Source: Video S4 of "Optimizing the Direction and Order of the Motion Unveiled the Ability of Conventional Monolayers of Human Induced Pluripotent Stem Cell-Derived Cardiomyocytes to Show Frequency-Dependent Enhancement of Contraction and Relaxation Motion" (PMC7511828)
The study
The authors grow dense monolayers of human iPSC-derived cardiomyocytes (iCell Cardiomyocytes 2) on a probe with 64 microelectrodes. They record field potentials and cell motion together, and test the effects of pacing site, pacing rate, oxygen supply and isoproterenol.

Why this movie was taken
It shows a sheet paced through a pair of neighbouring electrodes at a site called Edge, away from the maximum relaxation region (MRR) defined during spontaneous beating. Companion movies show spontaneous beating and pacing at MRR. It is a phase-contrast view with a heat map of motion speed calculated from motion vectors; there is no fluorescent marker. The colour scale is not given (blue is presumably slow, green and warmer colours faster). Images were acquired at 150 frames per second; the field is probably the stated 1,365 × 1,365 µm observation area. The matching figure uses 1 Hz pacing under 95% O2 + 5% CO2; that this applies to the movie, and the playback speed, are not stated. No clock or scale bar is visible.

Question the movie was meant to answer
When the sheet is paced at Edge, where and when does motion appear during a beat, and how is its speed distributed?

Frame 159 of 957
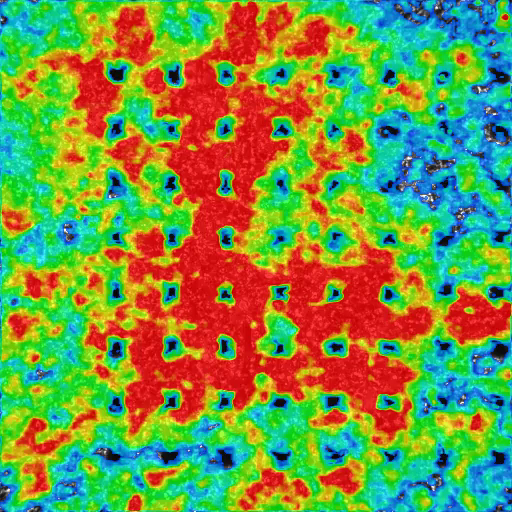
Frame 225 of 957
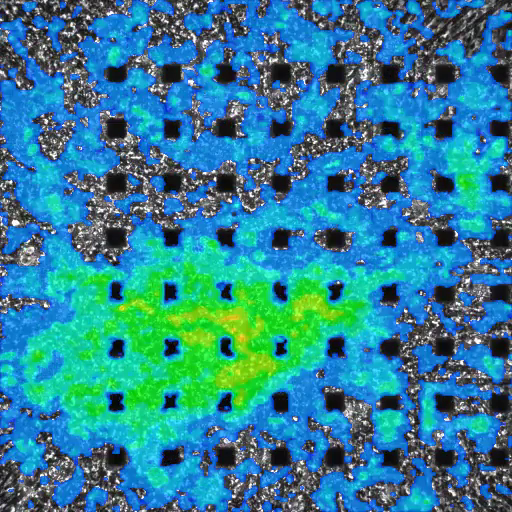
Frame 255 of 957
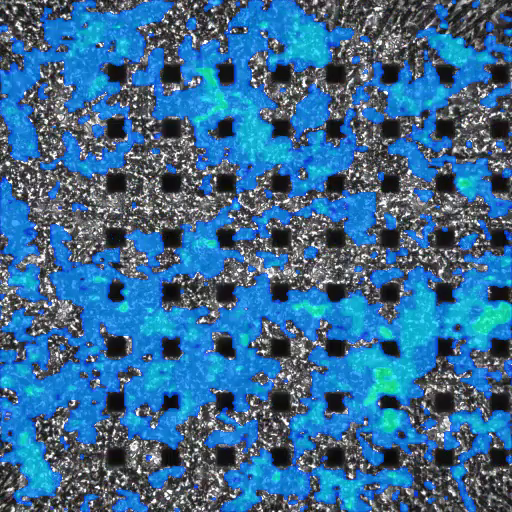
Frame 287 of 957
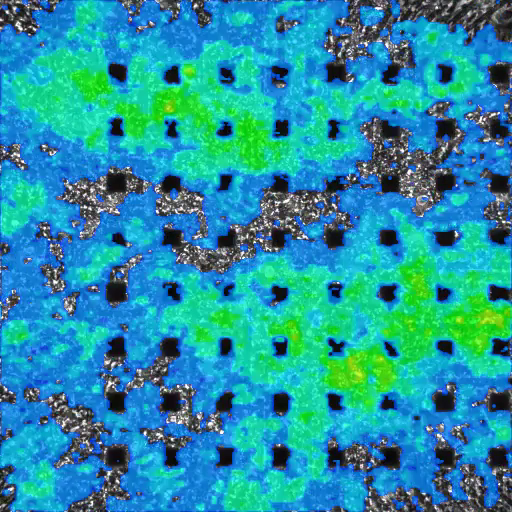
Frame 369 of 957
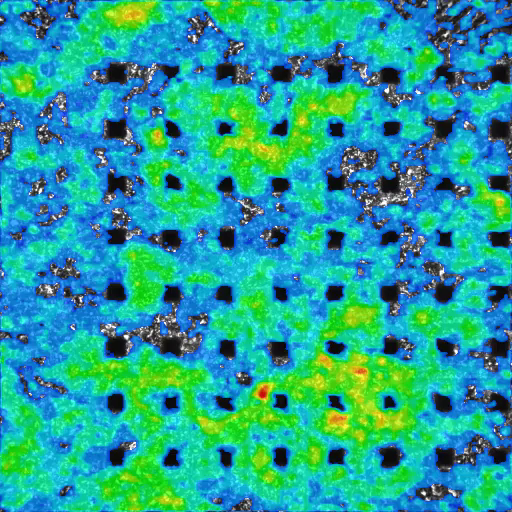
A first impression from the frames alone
The strip that stays slow in relaxation is crossed by top-speed tissue at contraction onset. Seen: at frame 159 a fast band runs through rows 1 to 6 and crosses the position of the later strip at the top of the scale. In relaxation (287-352) and return (383-406) the same tissue is among the slowest, and the fast bands lie along the strip on either side. Inference: these cells are not simply held down by strong local adhesion, because they move fast once per beat. The strip is more likely a balance line between opposing pulls that exists only in some phases, or it moves as a block during early shortening. This weakens the anchorage explanation in the notes and shows that relaxation is not the spatial reverse of contraction.

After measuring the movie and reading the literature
Slow strip still moves when contraction begins
In one beating sheet of human heart cells, a strip that barely moves during relaxation is carried along with the rest toward the pacing electrodes when contraction begins and then sits between tissue moving in opposite directions, so firm attachment to the dish alone is unlikely to explain it, although attachment was never measured.

Adhesion was not measured, so the reader's main argument, that this strip is not held down, can only be tested through motion. One of my own tests also failed: the strip is not the most strained tissue. In four of four Edge-paced beats, 9 of 20 bands shifted up or down shorten more.

A beating sheet of human heart cells shows a strip that hardly moves as the sheet relaxes. The first reader saw top-speed tissue cross it at the start of contraction. That is partly right. At frame 159, which is peak contraction speed and a single map state, the strip as a whole is average, 22.6 against 23.0 um/s; only x 180-260 is at the top of the scale. In the unmapped movie the strip is somewhat slower than the rest even early, ratio about 0.8. By relaxation the ratio is below one half, in four of four beats.

Tracking shows a sequence. The strip first travels about 1 um downward within about 100 ms and drifts back, while tissue above goes 2 um down and tissue below reverses to 1.8 um up, in four of four beats. The strip lies between these opposing movements. That is a balance line in the sense of motion; that balanced forces cause it is inferred.

Changing the pacing site is the best test available. Early strip motion points to the electrodes in 8 of 8 beats, within 15 degrees, though from only two sites in one sheet. Against the wrong site only 5-9% of strip blocks agree at four frames. Most of the sheet does the same, so this is common motion toward the pacing site. With the second site the strip moves 1.7 um sideways, and its excursion rises from half that of the rest to about nine tenths. Strong, direction-independent pinning would not allow that.

Some evidence favours a fixed component. Under the second site the strip is still displaced less in held contraction, 0.94 against 1.47 um. Relaxation maps in the three conditions correlate at 0.70-0.93. Modest adhesion, cell density or strength differences could set where the line forms.

The source paper prints the maps and states that direction depends on pacing site; its averaged traces in Figs 4 and 5 cannot show the strip. The nearest paper, PMC9299844, describes heterogeneous multiphasic motion on rigid dishes. What is left is a modest new case: a quiet strip whose quietness depends on the pacing site. Traction maps and more sheets are needed.

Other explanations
1. Stronger adhesion in the strip: for, half the excursion under Edge and spontaneous beating, less held displacement under MRR too. Against, it moves ~1.7 um under MRR (4 of 4 beats) and in S3 slow contraction reaches 2.3 times the speed of the rest (1 beat). ~15% as main cause; a partial contribution is open.
2. Fixed differences in contractile strength, calcium or cell density that decide where the balance line forms: compatible with, and upstream of, the preferred account; untested. ~50% as a contributor.
3. Heat-map or tracking artefact: unmapped S6 shows the same phases in 4 of 4 beats above a 0.044 um floor. ~2%. Coarse sampling does make the change look abrupt.
4. Different tissue at 159: displacement of at most ~4 um; rejected.
5. Inactive tissue passively carried: not excluded; strip strain is ordinary compared with shifted bands and no calcium was imaged. ~10%.

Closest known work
PMC9299844 (opened, passages) is nearest: hiPSC-CM monolayers on rigid glass or plastic move in heterogeneous, multiphasic ways despite uniform action potentials; this is nearly lost on detachment; a 1D model has stronger cells shortening while neighbours stretch, without requiring adhesion differences, though its discussion also invokes differential adhesion. Same: rigid dish, neighbours pulling on each other. Different: in the passages read, no quiet strip and no change of pacing site. Left as new: in one sheet, a strip quiet in relaxation under Edge and spontaneous beating is nearly as mobile as the rest when pacing moves to MRR.
PMC7511828 (source, opened): prints the maps and the dependence of direction on pacing site; no discussion of the strip.
PMC3984432 and PMC13574337: abstracts only; a tracking method and sarcomere-scale heterogeneity.

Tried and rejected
'The strip is the most strained tissue' (my first version): withdrawn; 9 of 20 shifted bands shorten more in each of 4 Edge beats, and 9 of 20 under MRR. At +12 frames under MRR it is near-extremal (1 of 20 more), but that is close to the pacing site. 'Motion toward the site is a strip property': withdrawn; sheet-wide. 'The whole strip is top speed': rejected, rank 49%. 'Onset' for 159: corrected to peak speed. 'Relaxation is unrelated to contraction': rejected, Spearman 0.51. Heat-map artefact: rejected. Spontaneous beats in the a check test were cut off in the output and are not used.

